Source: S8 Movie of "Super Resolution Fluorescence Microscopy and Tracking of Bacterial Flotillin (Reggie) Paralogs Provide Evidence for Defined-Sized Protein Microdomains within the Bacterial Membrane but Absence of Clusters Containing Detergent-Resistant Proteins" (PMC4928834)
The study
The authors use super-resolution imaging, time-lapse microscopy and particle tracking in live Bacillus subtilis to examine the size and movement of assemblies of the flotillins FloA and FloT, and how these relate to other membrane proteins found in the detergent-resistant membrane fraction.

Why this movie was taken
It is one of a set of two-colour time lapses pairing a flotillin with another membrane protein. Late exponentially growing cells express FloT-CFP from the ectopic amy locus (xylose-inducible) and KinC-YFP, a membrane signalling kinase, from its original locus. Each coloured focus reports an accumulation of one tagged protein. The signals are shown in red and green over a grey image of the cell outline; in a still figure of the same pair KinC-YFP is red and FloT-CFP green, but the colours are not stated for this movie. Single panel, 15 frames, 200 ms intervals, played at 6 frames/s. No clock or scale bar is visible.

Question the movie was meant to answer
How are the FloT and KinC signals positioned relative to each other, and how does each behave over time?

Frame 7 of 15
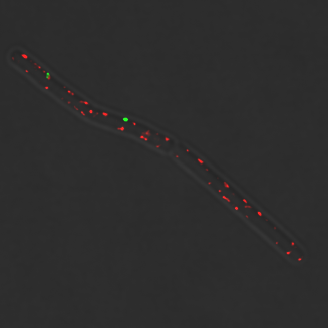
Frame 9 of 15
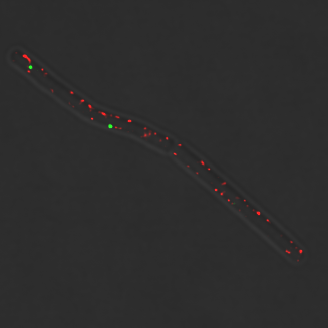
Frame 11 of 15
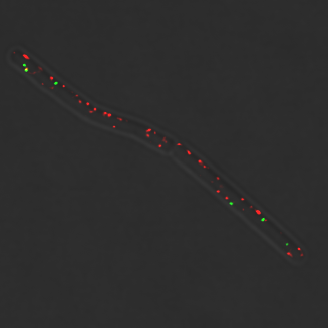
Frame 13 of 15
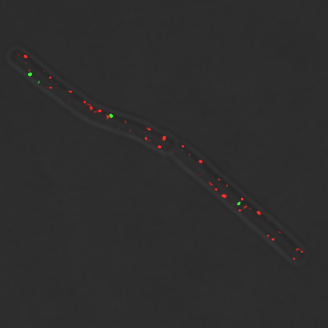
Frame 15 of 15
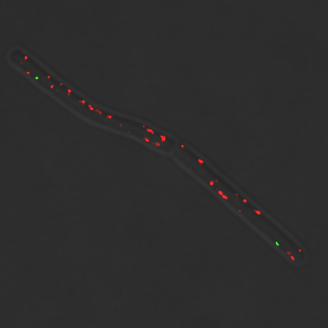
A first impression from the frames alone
FloT empties from the middle of the chain after 1 s while KinC stays there. By my approximate count from the contact sheets, about 12 of some 42 FloT foci in frames 1-6 lie in the stretch from shortly before the pinch to a similar distance beyond it. In frames 7-15 none of about 28 does, although FloT still appears toward both ends and at the bend. KinC continues in this stretch and ends with bright foci beside the pinch. The notes describe falling FloT counts but not this spatial gap. The gap spans the pinch, so one cell losing its FloT does not explain it easily. The pinch lies near the centre of the field, so stronger central illumination could bleach FloT-CFP there first. Alternatives are local FloT dispersal, exclusion from the division region, or chance, since foci in successive frames are not independent and the zone was chosen after the fact. If bleaching is the cause, the lack of refilling would suggest that FloT mixes along the cell more slowly than its apparent frame-to-frame jumps imply.

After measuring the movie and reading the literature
Gap in fading flotillin spots may be chance
Green flotillin spots do vanish from the middle of this one bacterial chain after about a second, but spots are also lost in most of the rest of the chain, only about four to eight tracked spots make up the early middle, and four other movies show no such loss at cell junctions.

The tests that would settle this cannot be run: there are no raw images, no illumination map and no second FloT/KinC chain. What follows concerns one chain.

FloT marks slow membrane assemblies in Bacillus subtilis, and KinC is a signalling kinase once thought to share them. The first reader saw FloT leave the stretch around the pinch after a second while KinC stayed. The pixels agree: 11 of 41 FloT foci lie there in frames 1-6 and 0 of 28 in frames 7-15, apart from one faint single-pixel signal in frame 10. KinC has 55 of 202 foci near the pinch early and 80 of 260 late.

The loss is wider than the middle. FloT intensity falls 59% at the bend and 69% in the right outer part; only the left end keeps its foci. The gap's right border is set by one focus that recurs near x=231-239.

The evidence is thinner than the counts suggest. Repeat sightings reduce the early gap to 4-8 tracks and all late foci to 10-18. For the reader's zone, track permutation gives P=0.03-0.06, or 0.11-0.14 with the spared left end left out. Allowing for the choice of window and time gives 0.09-0.19. The gap is therefore borderline, not established.

A gap caused by division should recur at junctions. Near hand-placed junctions in S6, S7, S9 and S10, neither colour drops significantly: 0 of 4 movies, against 0.28 to 0.00 in S8. Three of these carry FloT. The paper also places flotillins often at division sites, and earlier work found septal FloT in 22% of cells.

I infer that a few foci fell below a clipped display floor (peaks at 210 on a flat 45), and that their position was chance. Why they fell is untested. Bleaching is plausible, since one channel fades in S6, S7 and S10 and FloT-YFP bleaches in seconds under focused illumination. But S9 FloT-CFP shows no steady fade, S8 green rebounds in frames 11 and 13, and the left end keeps its foci. Central illumination fits poorly because the right outer part is lost too and KinC falls no faster in the middle.

The empty space teaches little about mixing. At about 0.004 um2/s, FloT foci would not cross a micrometre in 1.8 s, so a stretch that loses its few foci should stay empty.

The source paper uses S8 only to show that the two proteins do not move together; the figures viewed do not plot the gap. The gap is there as drawn; a biological emptying is not supported.

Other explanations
1. Uneven loss with the left end spared (tilt, focus, or brighter left half): about 15%. For: share of foci at the left end rises, track permutation P=0.02-0.06, post hoc. Against: KinC intensity falls 29% at the left end.
2. Stronger illumination at the centre: about 6%. For: the pinch is near the frame centre. Against: the right outer part loses 69% of FloT; KinC falls 16% in the gap, 15% at the bend, 29% and 33% at left and right; two-colour confocal lines were scanned one after another. Illumination map not available; frame centre need not be field centre.
3. FloT excluded from or dispersed around the division region: about 5%. For: complete gap spanning the pinch. Against: FloT is in the zone in all of frames 1-6; no such change at 13 junctions in the three FloT movies (S7, S9, S10); flotillins frequent at division sites in the paper and septal FloT in 22% of cells in PMC3551649.
Remainder, about 4%, other.

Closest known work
Nearest: PMC4928834 (opened), the source: same movie, slow FloT, bleaching with regain by subunit exchange in 2-3 s, flotillins at division sites. Differs: no axial gap analysed. What is left as new is only an unexplained gap in one chain.
PMC3551649 (opened): dynamic FloT-YFP foci; 26% of foci on septal/polar membrane, 22% of cells with septal FloT. Differs: no loss over seconds.
PMC4409396 (opened, passages): FloA and FloT foci reorganise at 1 s intervals. Differs: no local emptying in the passages read.
PMC7871415 (abstract only): photobleaching as a known confound of time lapses. No closer report in 3 searches.

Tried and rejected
Tests the claim needs that could not be run: unthresholded FloT profile, illumination map, replicate FloT/KinC chain, bleach-and-refill.
Detection thresholds 10-100 give 48-40 early and 32-28 late foci, so my threshold does not set the gap; the display floor cannot be undone. Cutting the zone at x=240 instead puts a recurrent focus (x=231-239) inside it and gives 0.56 late foci per frame, so the right edge rests on about one persistent focus. Naive Fisher (p=0.002) rejected for repeat sightings. Strict linking with uniform placement (P=0.004) judged too harsh, as it splits tracks. Scan of other channels for any emptying: S10 red p=5e-6 and S6 red p=4e-4 match or approach S8's 1.2e-4, but the other unthinned channels do not; thinned channels reach p<=1e-3 in 2-52% of draws. In S8, emptying (1.2e-4) is stronger than filling in reversed time (0.003), which is against pure noise and agrees with a falling FloT signal.

